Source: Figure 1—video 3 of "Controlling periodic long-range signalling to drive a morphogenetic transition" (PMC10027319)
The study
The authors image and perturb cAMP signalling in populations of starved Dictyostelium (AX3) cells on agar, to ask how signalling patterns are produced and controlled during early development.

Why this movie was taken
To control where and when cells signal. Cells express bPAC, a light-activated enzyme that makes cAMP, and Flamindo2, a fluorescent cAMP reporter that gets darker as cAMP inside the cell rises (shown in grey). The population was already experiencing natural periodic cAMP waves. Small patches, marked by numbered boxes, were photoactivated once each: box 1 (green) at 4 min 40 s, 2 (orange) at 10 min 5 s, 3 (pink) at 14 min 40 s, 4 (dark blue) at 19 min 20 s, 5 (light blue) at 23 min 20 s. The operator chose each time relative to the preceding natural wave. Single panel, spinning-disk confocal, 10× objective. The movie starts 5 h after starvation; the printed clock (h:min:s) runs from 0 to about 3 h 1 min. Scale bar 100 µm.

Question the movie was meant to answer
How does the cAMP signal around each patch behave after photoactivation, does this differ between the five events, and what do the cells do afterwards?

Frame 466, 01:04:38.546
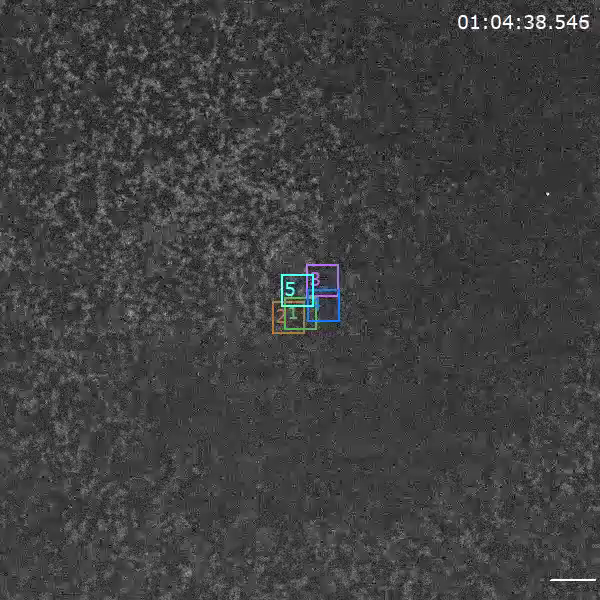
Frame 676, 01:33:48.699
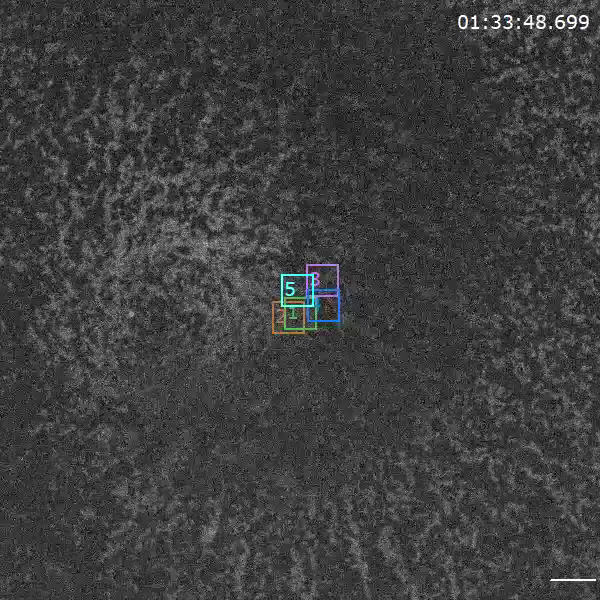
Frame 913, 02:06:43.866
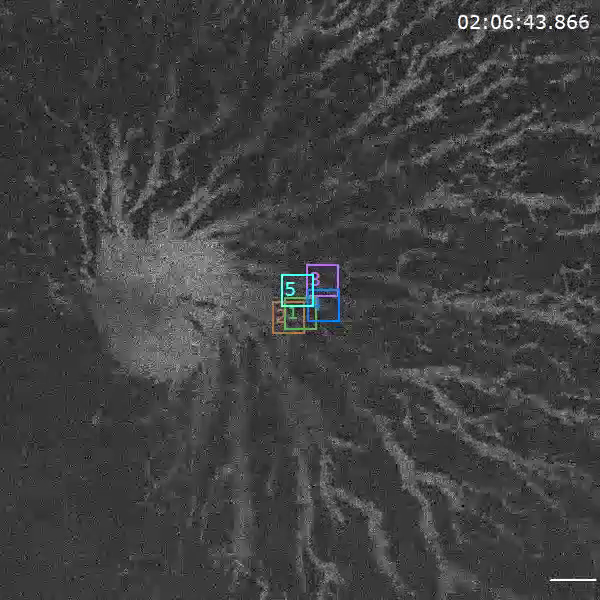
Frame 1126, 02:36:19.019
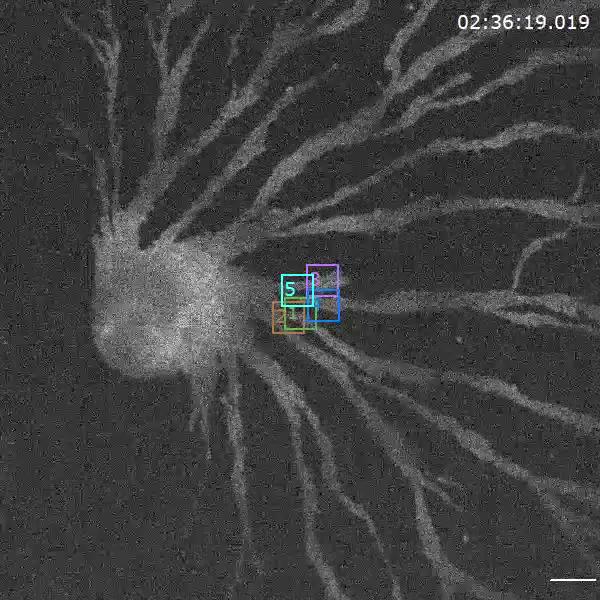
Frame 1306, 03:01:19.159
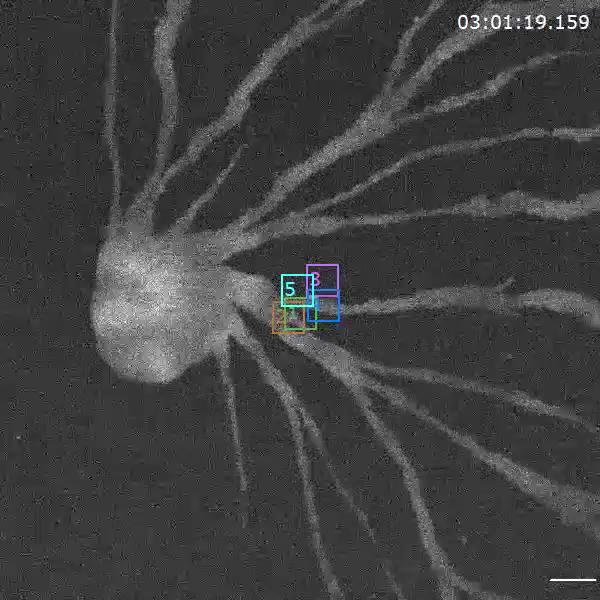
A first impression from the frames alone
The mound fires about every 2 min on multiple arms while its streams are still crossed about every 3 min. Seen: from about 2:43 two, later two or three, curved dim bands follow one another across the mound (clear in frames 1194 and 1268). The notes time local firing in the mound often near 2 min and stream crossings near 3 min. A connected relay medium should pass every wave outward, so some arms must merge, fail or be blocked near the mound edge. Inference: packed cells may recover faster than stream cells, so the mound-stream junction acts as a frequency filter and uncouples the mound from its supply lines.

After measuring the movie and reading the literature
One mound outpaces its streams; surplus waves disappear
In the last 18 minutes of this one movie, one cell mound signals about every 2 minutes while the streams feeding it still receive a wave about every 3 minutes; along 4 of 5 paths checked, up to 8 waves inside the mound became about 6 or fewer beyond its edge.

A Dictyostelium mound sends cAMP waves out along the streams that feed it. In one mound, for about 18 minutes, more waves ran inside than reached the streams. This did not repeat in any of 5 other movies, and the cause was not tested.

From 2 h to 2 h 18 min, mound and streams share one rhythm of 2.8-3.4 min. In the last 18 min the inner mound peaks at 2.0 min, while all 8 rings beyond 60 pixels peak at 3.0-3.3 min. Wave counts fall on 4 of 5 paths, from at most 8 inside to about 6 or fewer outside; the fifth shows no clear drop. Kymographs show neighbouring bright bands merging near the margin and the dark wave between them vanishing. Mound signal put into stream noise would have been detected at 6 of 6 stream sites.

The picture is not clean. The best counts give 2.2-2.3 min rather than 2.0, some inner positions count only 5-6, and two of five fixed mound sites show about 3.8 min. A few noisy stream positions count 7-8.

Extra arms accompany the fast rhythm: winding is mostly -1 until 155 min and mostly -2 to -3 at 30-50 pixels in the last 14 min. By eye, shorter bouts came earlier, near 135-142 and 148-152 min.

The best reading is relay failure in the outer mound. Mound amplitude hardly changes when the rate rises, which speaks against two equal interleaved groups of cells. Layers or mixed cells remain possible, more so because the source gives 3-4 min as the fastest firing. Faster recovery of packed cells is only an inference. 'Uncoupled' is too strong, since about 6 of 8 waves pass.

Three comparison movies end before this stage and one was light-paced. The one comparable movie, Figure 10's, has only brief 2 min patches. The source reports about 3.3-3.4 min for one and three arms and an unchanged stream frequency; its stills of this movie stop at 120 min. The streams here agree with it; the mound does not.

The nearest paper opened, Singer et al., already reports complex signalling in wild-type mounds, and in tgr mutants fast switching and grouped waves in streams. What is left as new is the simultaneous difference between mound and streams, in a single case, within openly licensed literature. Single-cell tracking across the edge, imaging in z, and pacing the mound at 2-3 min would decide.

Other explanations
1. Two interleaved cell groups or layers in the mound, each firing every ~4 min or at its own rate, including a fast upper layer over a 3 min base. For: the source's fastest firing is 3-4 min, it proposes mixing of cells relaying different arms, and cells are unresolved here. Against: equal interleaved groups should lower modulation, and mound amplitude did not fall; this does not exclude layers. About 30 %.
2. One tilted 3 min scroll wave in projection. Against: it predicts 3 or 1.5 min, not 2.0 (inference; not imaged in z). About 5 %.
3. Streams too noisy to show 2 min waves. Against: 6 of 6 sites fall below the injected 5th percentile. Under 5 %.
4. Display, splice, focus or bleaching artefact. Against: both rhythms coexist in the same frames, and the earlier window has one rhythm. Drift and focus were not measured separately. Under 5 %.
5. Doppler shift from rotating cells: not measured; it should not by itself remove waves. Under 5 %.

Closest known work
Nearest opened paper: PMC6478855 (Singer 2019). Same: complex signalling changes in wild-type mounds at the stream-to-mound transition; in tgrB1-/tgrC1- mutants 1-, 2- and 4-5-armed spirals, single cells switching between slow and fast, intervals down to about 1 min, grouped waves in streams. It also cites 2-3 min periods in late aggregation, so a 2 min rhythm alone is not new. Differs: its grouped waves travel in mutant streams; here streams stay near 3 min.
Source PMC10027319 (opened): same transition, but an unchanged wave period.
Left as new: a simultaneous mound-stream rate difference with waves lost near the margin, in one wild-type-background (AX3 with bPAC and Flamindo2) mound.
Abstract only: PMC6408547 (modelled centre frequency depends on density); PMC13710842 (multi-armed spirals in chemotaxis-deficient cells, from alignment interactions). Siegert and Weijer 1995, cited for multi-armed mounds, was not available to read and could contain this.

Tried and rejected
Fixed-point trough picking gave inconsistent mound intervals: 5 waves at three sites, 3 at two; reported above as evidence against a uniform rhythm. A first scan of other movies used misplaced crops and was redone. The noisy-stream idea was tested and disfavoured. Single-cell firing, z, cell recovery and winding beyond r=50 px were not measured.

